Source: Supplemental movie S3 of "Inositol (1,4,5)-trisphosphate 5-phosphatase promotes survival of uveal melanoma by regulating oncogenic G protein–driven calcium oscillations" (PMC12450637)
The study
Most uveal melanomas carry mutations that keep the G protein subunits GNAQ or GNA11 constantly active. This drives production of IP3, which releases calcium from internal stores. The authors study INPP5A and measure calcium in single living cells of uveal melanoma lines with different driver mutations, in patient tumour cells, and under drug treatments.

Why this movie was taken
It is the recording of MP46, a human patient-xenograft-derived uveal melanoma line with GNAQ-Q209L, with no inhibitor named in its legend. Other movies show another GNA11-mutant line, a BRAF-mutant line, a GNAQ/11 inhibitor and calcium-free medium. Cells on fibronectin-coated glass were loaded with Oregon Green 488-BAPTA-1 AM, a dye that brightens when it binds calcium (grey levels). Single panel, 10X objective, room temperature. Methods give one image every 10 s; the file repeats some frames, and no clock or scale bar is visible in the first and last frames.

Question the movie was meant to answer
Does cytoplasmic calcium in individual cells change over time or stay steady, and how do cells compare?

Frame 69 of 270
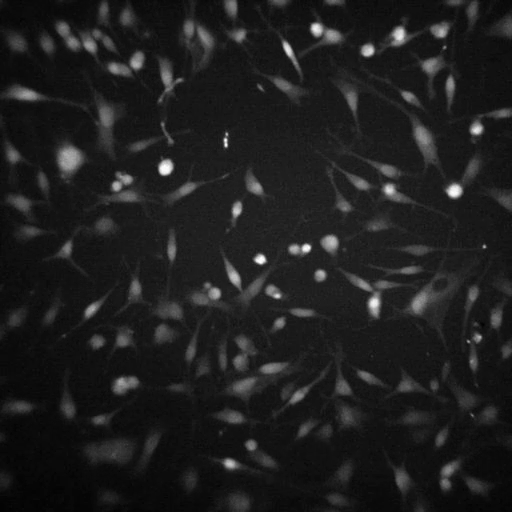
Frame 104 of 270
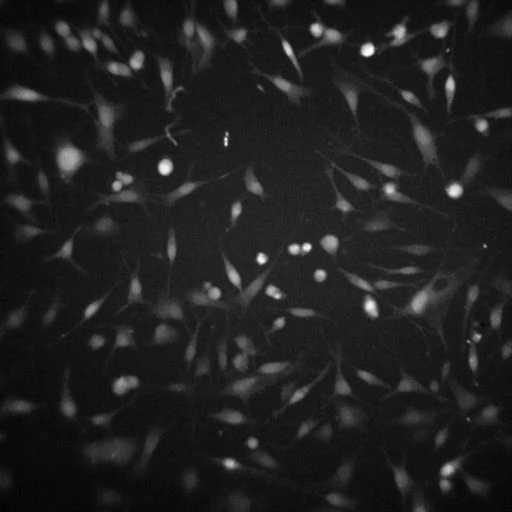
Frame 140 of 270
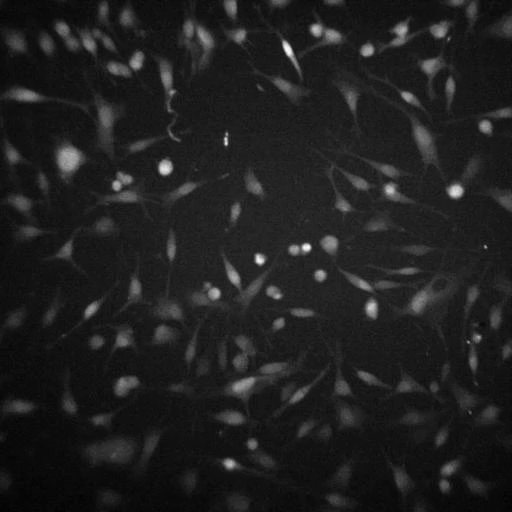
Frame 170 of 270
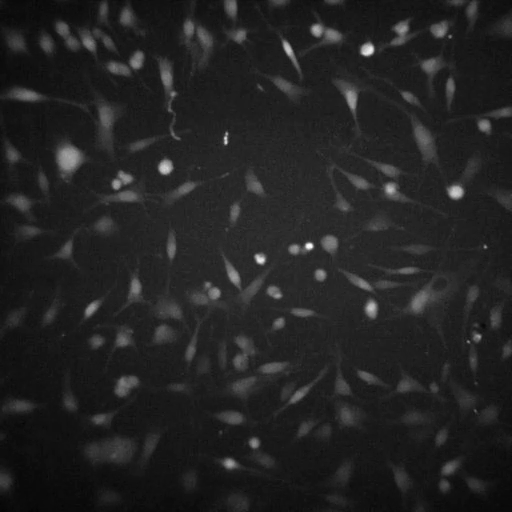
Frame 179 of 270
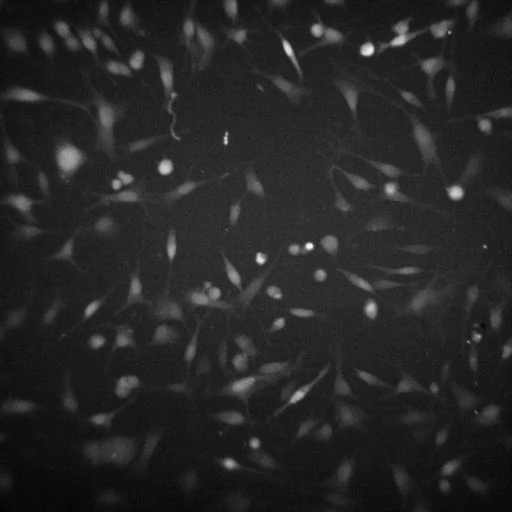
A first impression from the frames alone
Several separate oscillators shorten their intervals together, so the speeding up may be population-wide. The notes treat acceleration as a trait of the large spread cell (rises near frames 53, 98, 132, 164, 192, 216, 233, 251). The bottom spindle also speeds up late (86, 131, 181, 219, 250: gaps 45, 50, 38, 31 frames). In the sampled frames the upper-right rounded cell switches on between 100 and 104, 162 and 170, 216 and 222, and 262 and 270, so its gaps also shrink. The left rounded cell turns on between 123 and 131, about 185 to 188, and between 231 and 239, with a hint of the same trend. Different shapes and phases with one trend suggest a shared slow variable. Inference: falling dye buffering as dye is lost, rising IP3, light-driven sensitisation of IP3 receptors, or faster store refilling. Cooling to room temperature would normally slow release and pumping, so it is a poor explanation.

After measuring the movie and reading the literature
Calcium pulses start late, but few speed up
In this melanoma movie one large cell pulses calcium much faster over time, but in 37 to 40 carefully counted cells the gaps between pulses do not shorten on average; what most repeat-pulsing cells share is a quiet lead-in of about ten minutes.

The tests that would identify a cause (dye load, light dose, temperature, a genetic sensor) cannot be run on these files. What can be tested is whether gaps between calcium spikes shorten across the population.

The listed timings are largely there. The large spread cell goes from 300 to 120 s between spikes. The bottom spindle goes 300, 340, 240, 220 s; the upper-right cell 420, 350, 350 s; the left cell 380, 360 s, a two-image difference. One of four accelerates clearly and one partly.

I traced 147 cells and compared each cell's last and first gap with random reorderings of its own gaps. A loose detector supports the claim: ratio 0.79, p=0.002, 38 of 59 cells shorter. But several first gaps begin at weak crossings. With spikes of consistent height, 37-40 cells give 0.98-1.03, p at least 0.68. Twelve other settings all lie below 1 (0.83-0.97), the closest at p=0.051. Gaps do not shorten with recording time, and cells that start latest are not fastest. Simulation says a 10% shrink per gap would be found in 93% of cases, but 5% in only 37%. A strong common acceleration is therefore unlikely; a weak one remains possible.

None of five other movies gives a firm repeat. Tumour cells lean the claimed way and are significant in some settings; 5 of 6 usable cells in mmc3 shorten. After the INPP5A inhibitor, gaps lengthen, most clearly early on, which resembles the known lengthening after stimulation (PMC10754692). Calcium-free medium leaves noisy traces with no consistent trend among better cells, and the BRAF line has almost no repeat events: 3 of 83 cells.

What most repeat-spiking MP46 cells here share is a late start: 43 of 47 wait longer than their own period, with a median of 11 min against 5 min; tumour cells, 61 of 80. As cells join, total activity rises, which can pass for acceleration. Start time is unrelated to brightness, fading or position. Its cause is untested: settling after loading and rinsing, temperature and uniform light remain open, and the paper's MP46 example traces start earlier, near 3 min.

The paper gives mean rates and, in the passages and Figs 4-6 viewed, does not discuss gap trends.

Verdict: acceleration is seen in individual cells; acceleration of the population is not supported.

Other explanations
1) A slow variable shortens all gaps (first reader). For: large cell, the below-1 lean, tumour and mmc3 hints. Against: curated 37-40 cells, no fall with recording time. Weak form 25-30%, strong form under 10%.
2) Dye loss or light dose drives it. For: cell signal falls to about 47%; acceleration correlates with fading, rho -0.32, p=0.02 (one of four covariates, uncorrected). Its sign is that cells keeping MORE signal accelerate more, against this rival. No relation with start brightness, radius or background; start time unrelated to six covariates, all p>0.15. S9 fades similarly yet lengthens, but the drug confounds this. The needed tests (dye, light, temperature, genetic sensor) cannot be run. 10%.
3) Detection faults explain the loose result: removing weak crossings moves 0.79 to about 1.0, though missed spikes and smaller samples may also hide a real trend. 65%. Pure end-of-movie bias is not the cause: the permutation respects it and a stationary simulation gives 1.00, 0.89-1.13.
4) Cell-specific cause in the large cell, such as store refilling or calcium entry: compatible, untested, one cell.

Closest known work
Nearest opened: PMC10754692, which describes intervals that gradually lengthen after stimulation in many cell types, modelled by store depletion. Same question, opposite direction to the claim; consistent with the lengthening after the inhibitor in S9. PMC12373179 (opened): stochastic spiking with large cell variability in stimulated HEK293 cells; no oncogene-driven cells in the passages read. PMC10965444 (opened): INPP5A loss raises calcium in GNAQ/11-mutant cells; no oscillation timing in the passages found. PMC12450637 (source, opened): same oscillations, mean rates only. PMC11567556 and PMC8718804 (not opened, openings seen): phototoxicity in general. Left as new: only the unexplained late start, which is uncontrolled; no paper on it in these cells appeared in the searches.

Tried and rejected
Loose detector: apparent acceleration came with weak early crossings. First handling of the black image made false peaks at frames 135-142; fixed before the quoted tests. Cox model stratified by cell gave about 0 for the main movie (z 0.15 and 0.61) and slowing in S9; not relied on because its null was not calibrated. Positive control: the permutation test does detect the lengthening in S9. Not done: inserting artificial spikes into early frames to measure early sensitivity; manual scoring by a second reader. Correction to my earlier draft: a check is mmc6 (OCM-1A, 83 cells), not S6/mmc7, and tumour-cell p values were understated in range.

